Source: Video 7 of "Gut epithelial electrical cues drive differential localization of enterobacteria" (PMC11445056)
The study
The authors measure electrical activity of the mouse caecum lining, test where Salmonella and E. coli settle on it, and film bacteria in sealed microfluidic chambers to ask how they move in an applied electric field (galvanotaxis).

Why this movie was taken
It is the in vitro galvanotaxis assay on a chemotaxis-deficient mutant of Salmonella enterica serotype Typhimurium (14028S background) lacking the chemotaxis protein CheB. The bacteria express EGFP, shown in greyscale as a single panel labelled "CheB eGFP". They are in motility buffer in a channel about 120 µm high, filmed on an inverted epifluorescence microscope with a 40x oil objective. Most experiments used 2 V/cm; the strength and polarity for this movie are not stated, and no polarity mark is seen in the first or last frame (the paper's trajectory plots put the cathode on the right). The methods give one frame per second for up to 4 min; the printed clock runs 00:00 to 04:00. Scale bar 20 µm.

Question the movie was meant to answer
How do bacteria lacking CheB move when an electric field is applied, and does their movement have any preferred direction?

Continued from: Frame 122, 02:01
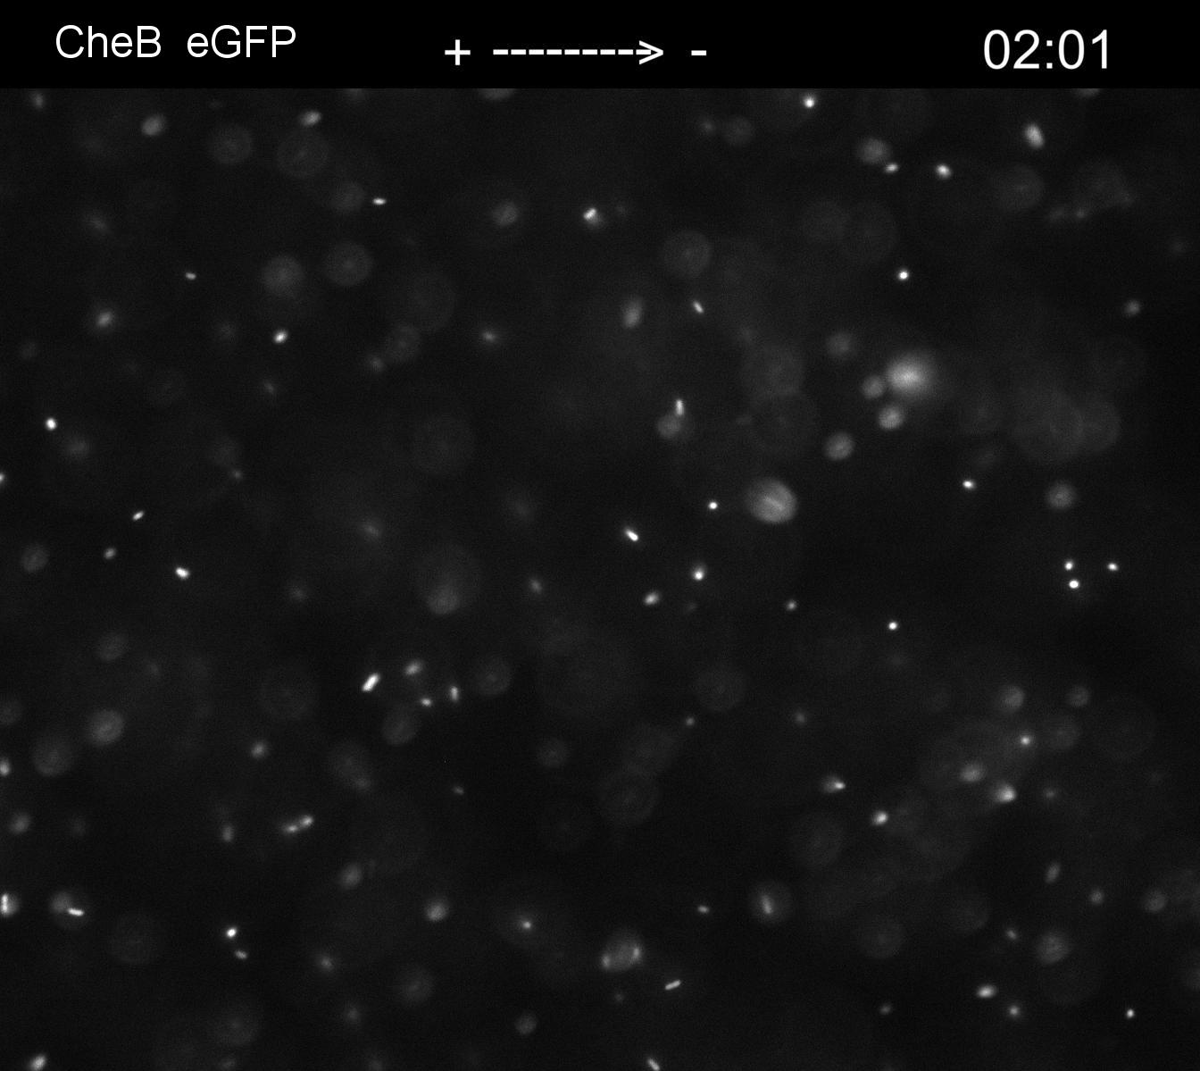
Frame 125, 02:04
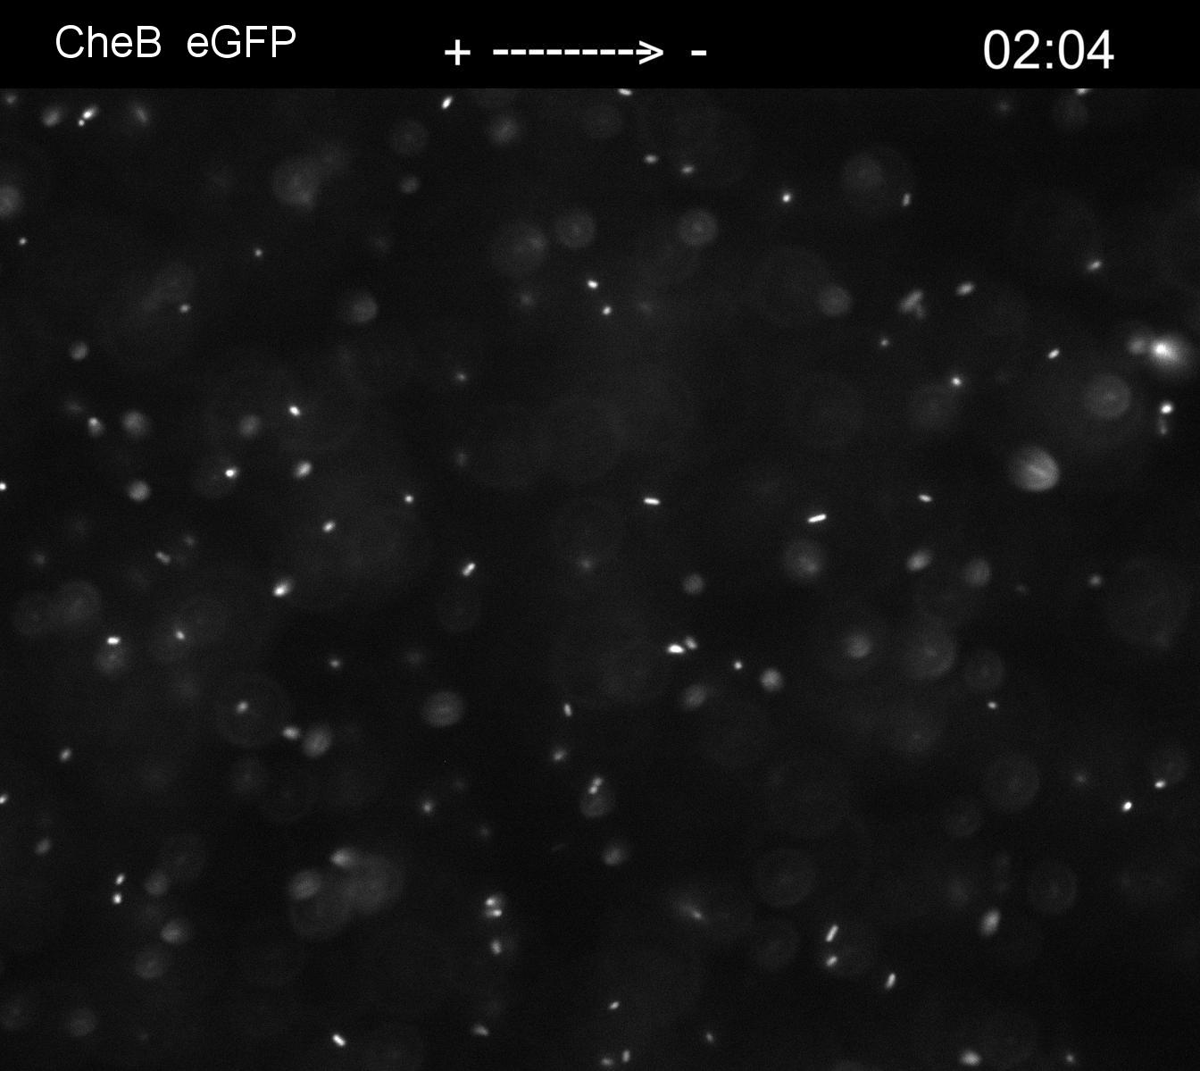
The CheB-deficient cells settle into sustained transport toward the new cathode, so the reversal was not a brief rebound. The population averages about 12 µm/s, the same as toward the old cathode and without gradual build-up, as expected of a prompt field-driven drift. Two large defocused cells move steadily at roughly 11 µm/s.

Speed still varies between cells over about 8 to 15 µm/s. One bright rod turns from oblique to nearly parallel with the field while moving at about 13 µm/s, whereas two rods lying along the field advance at only about 8 to 9 µm/s, so alignment does not predict speed.

Sharp cells span nearly the whole range, so depth-dependent flow can account for only part of the variation. Random swimming added to a common drift is also a poor fit, because cells differ along the field but scatter across it no more than Brownian motion would. Lasting differences between cells, perhaps in surface charge, therefore seem the likelier cause, although nothing in this movie reports charge.

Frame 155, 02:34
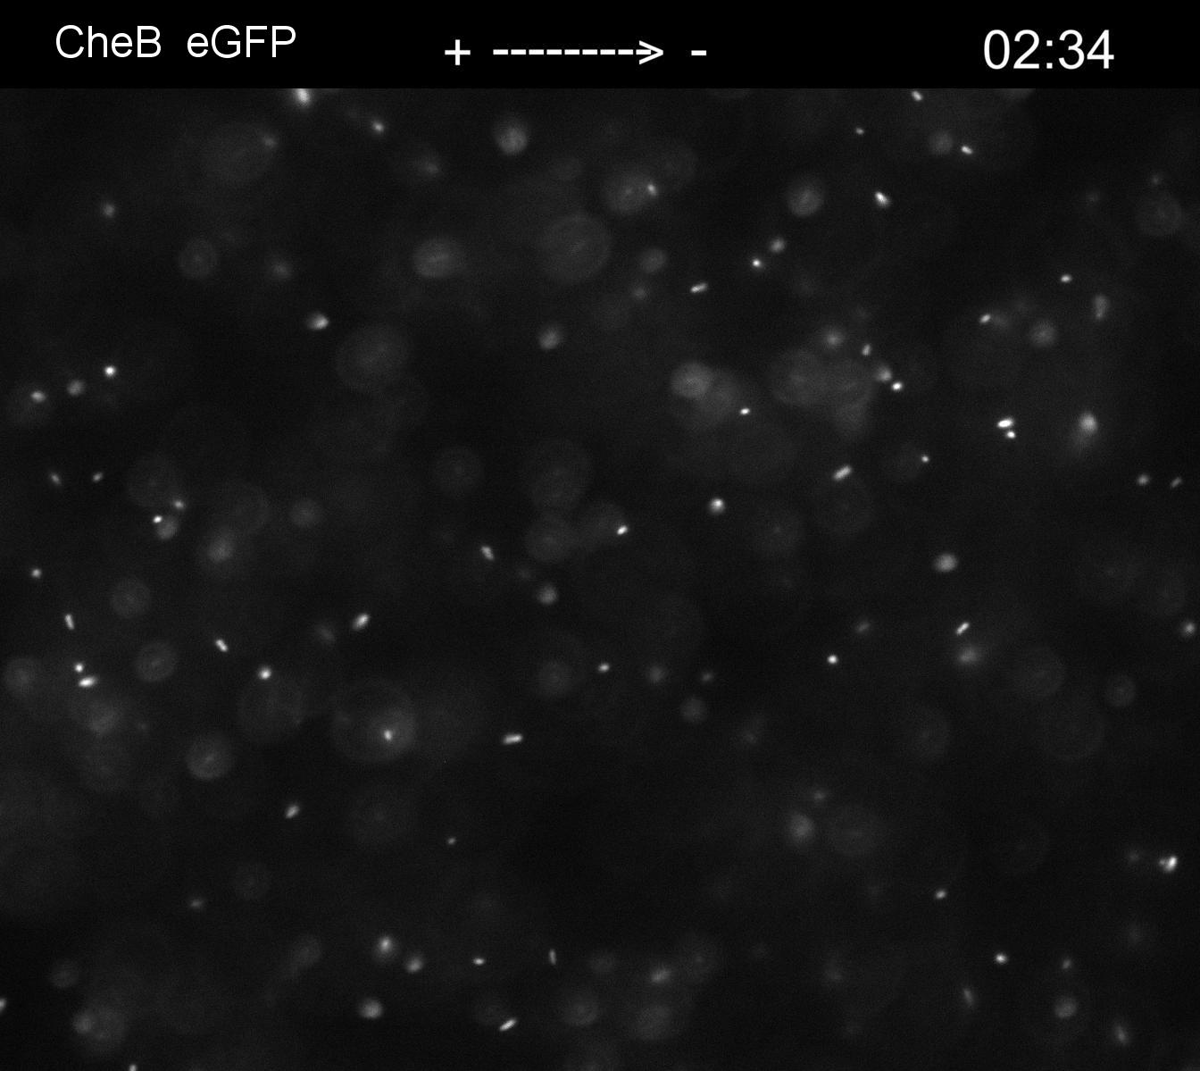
The field keeps carrying CheB-deficient cells toward the new cathode, and every one-second step from 02:04 to 02:34 is cathodal, averaging about 12 µm/s. The two most conspicuous cells near the cathodal edge at 02:04, one bright and one defocused, are gone by 02:09, as expected if they left the view at that speed. A cell crosses the field in roughly 10 to 20 s, so nearly all the bacteria at 02:34 should be newcomers.

Even so, cells remain dispersed without collecting at the cathode, and sharp rods still point along, across and oblique to the field. Resupply from the anodal side therefore balances loss, and the newcomers are carried as readily as their predecessors.

If this run used 2 V/cm, typical electroosmosis would give several to about 10 µm/s, close to the observed drift. A fully closed channel should also produce return flow at some depths, but none of the depths resolved here shows a group moving toward the anode. Beads in the paper's companion movie creep toward the cathode at only about 0.5 µm/s; their surface charge may oppose the flow and the field strength is not printed, so they do not measure the flow itself.

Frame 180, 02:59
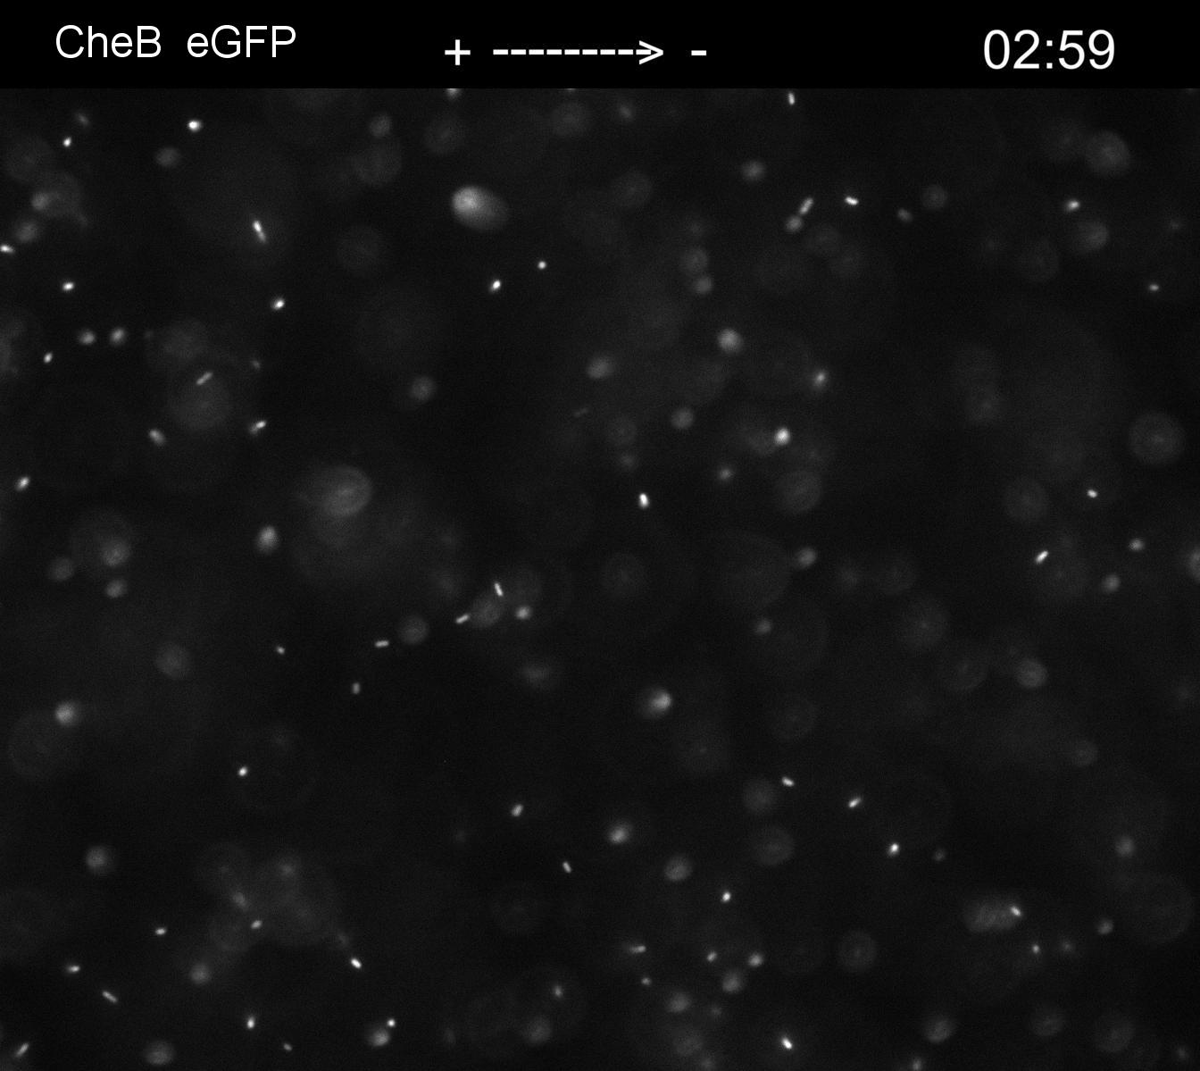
The field moves CheB-deficient cells toward the cathode to the end of the interval, nearly a minute after reversal. Mean drift holds near 11 to 12 µm/s through 02:57, then falls to about 9.5 and 7 µm/s over the next two seconds. One unusually bright, defocused cell or small cluster shows both phases: it covers about 11 µm each second from 02:55 to 02:58 and about 8 µm in the next, roughly 41 µm in all.

The steady minute means that cells did not lose their response during exposure. Electroosmotic and electrophoretic drift predict such persistence. A cell response that failed to adapt without CheB could persist too, but the rods at 02:59 still point along, across and oblique to the field, with no gradual alignment. They also remain dispersed, so supply still appears to balance loss.

The late slowing affects the population together, so a weakening field or flow is more likely than adaptation by individual cells, although nothing here reports the current.

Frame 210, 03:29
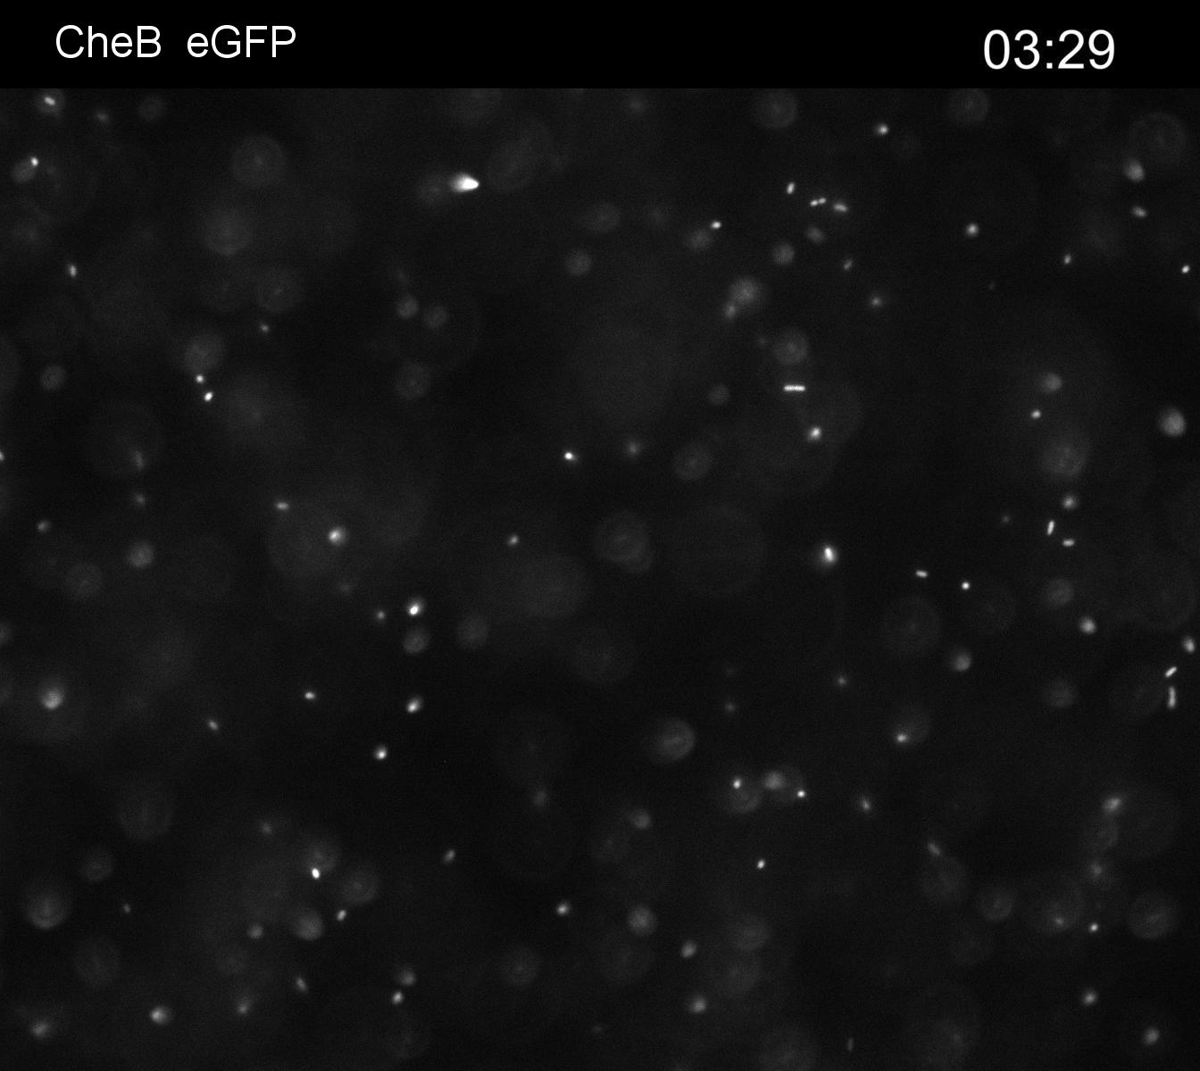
Cathodeward transport of the CheB-deficient cells has stopped, and they are back to wandering locally. The population moves only about 1.5 µm between 02:59 and 03:00 and not at all after that; the polarity mark is gone from 03:01, so the field was probably switched off about 02:59. The brightest cell, which had been travelling at about 11 µm/s, moves only 1 to 2 µm in the next second, so it coasted for well under a second. It then stays within a few micrometres until 03:29, moving in and out of focus. Two others, near the centre of the view, also shift only about 5 µm, one changing from a sharp rod to a blurred disc.

Neither lingering directional movement nor rebound follows. Electroosmotic or electrophoretic drift should stop this promptly, whereas a persistent steering state would probably outlast the field. The wandering matches the first minute in size as well as in lack of direction: displacement again grows by about 0.45 µm² per axis each second, as Brownian motion would give. Most cells therefore show no sign that their own swimming had added to the transport.

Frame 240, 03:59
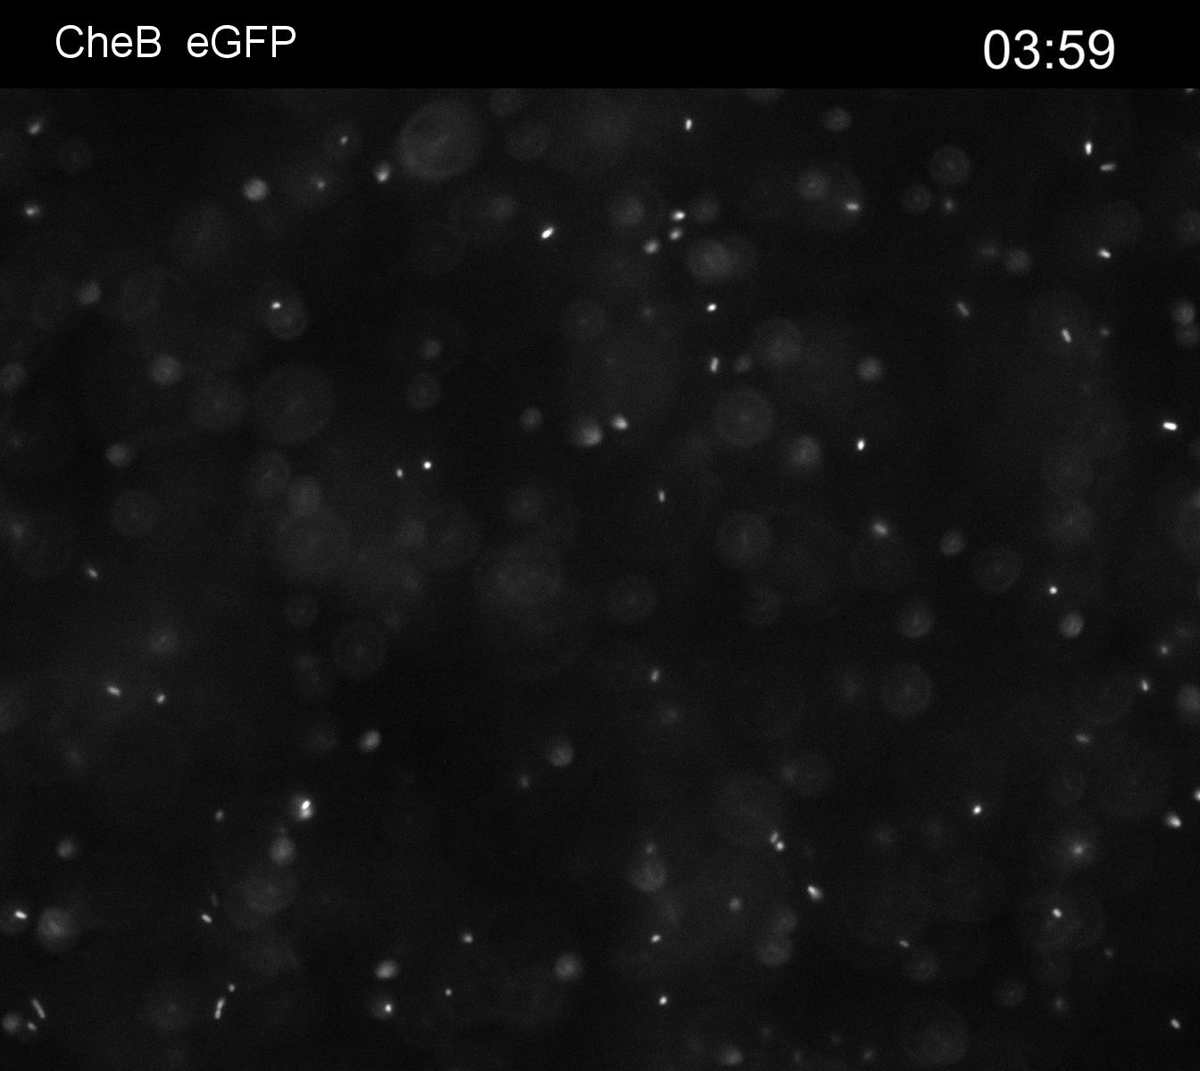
The CheB-deficient cells continue unguided local wandering to the end, with no polarity mark, collective drift or delayed return toward either electrode. The brightest cell ends roughly 7 µm from its 03:29 position and, from 03:49, swells into a broad disc as it leaves focus. A rod about twice the usual length, perhaps a dividing cell, turns end-on and then blurs.

Near the centre, two neighbours stay within about 5 µm of their starting points, but one blurs as the other sharpens. Their opposite depth changes indicate individual motion rather than shared flow or focus drift. Brownian motion explains these displacements and also the loss of sharp rods within a few seconds as they diffuse out of the focal plane. About 1% of sharp cells appear and vanish too quickly for that, so a few fast swimmers are possible.

The population therefore shows a reversible cathodal preference only under the field, and CheB is not required for it. Passive electrokinetic carriage is the most probable cause, but non-motile cells of this strain are needed to exclude active galvanotaxis.

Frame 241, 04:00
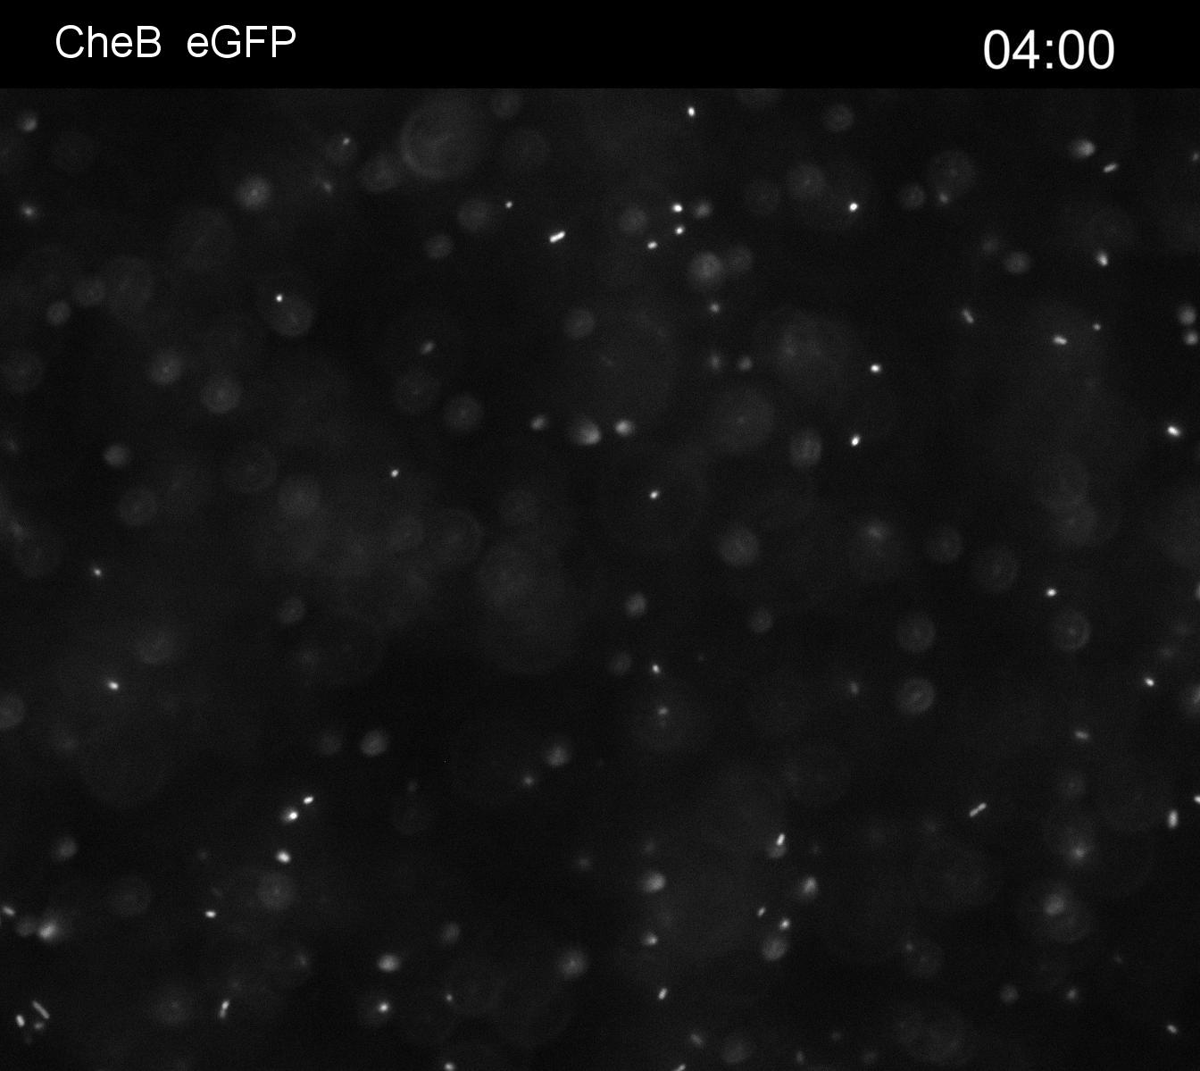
Over the last second, with the field off, nearly all CheB-deficient cells barely move, while a very few change too fast for diffusion. The three rods clustered in the upper part of the view, and the blurred pair below them, shift only about 1 to 2 µm, with no shared heading. One bright rod turns from foreshortened to broadside, as does another toward the lower right. Thermal motion explains displacements and rotations this small.

However, one sharp cell left of centre has no precursor a second earlier at 03:58 and no sharp successor at 04:00, while its dimmer neighbour stays within about 1 µm. A blurred disc newly present about 8 µm away could be the same cell after a short run. Another sharp cell appears above without a clear precursor. These are probably swimmers crossing the focal plane, which supports, without proving, that some motors are active. They are rare, about 1% of sharp cells, so they cannot account for the movement of the whole population under the field. Motility without common direction again indicates that the cathodal bias depended on the applied field.

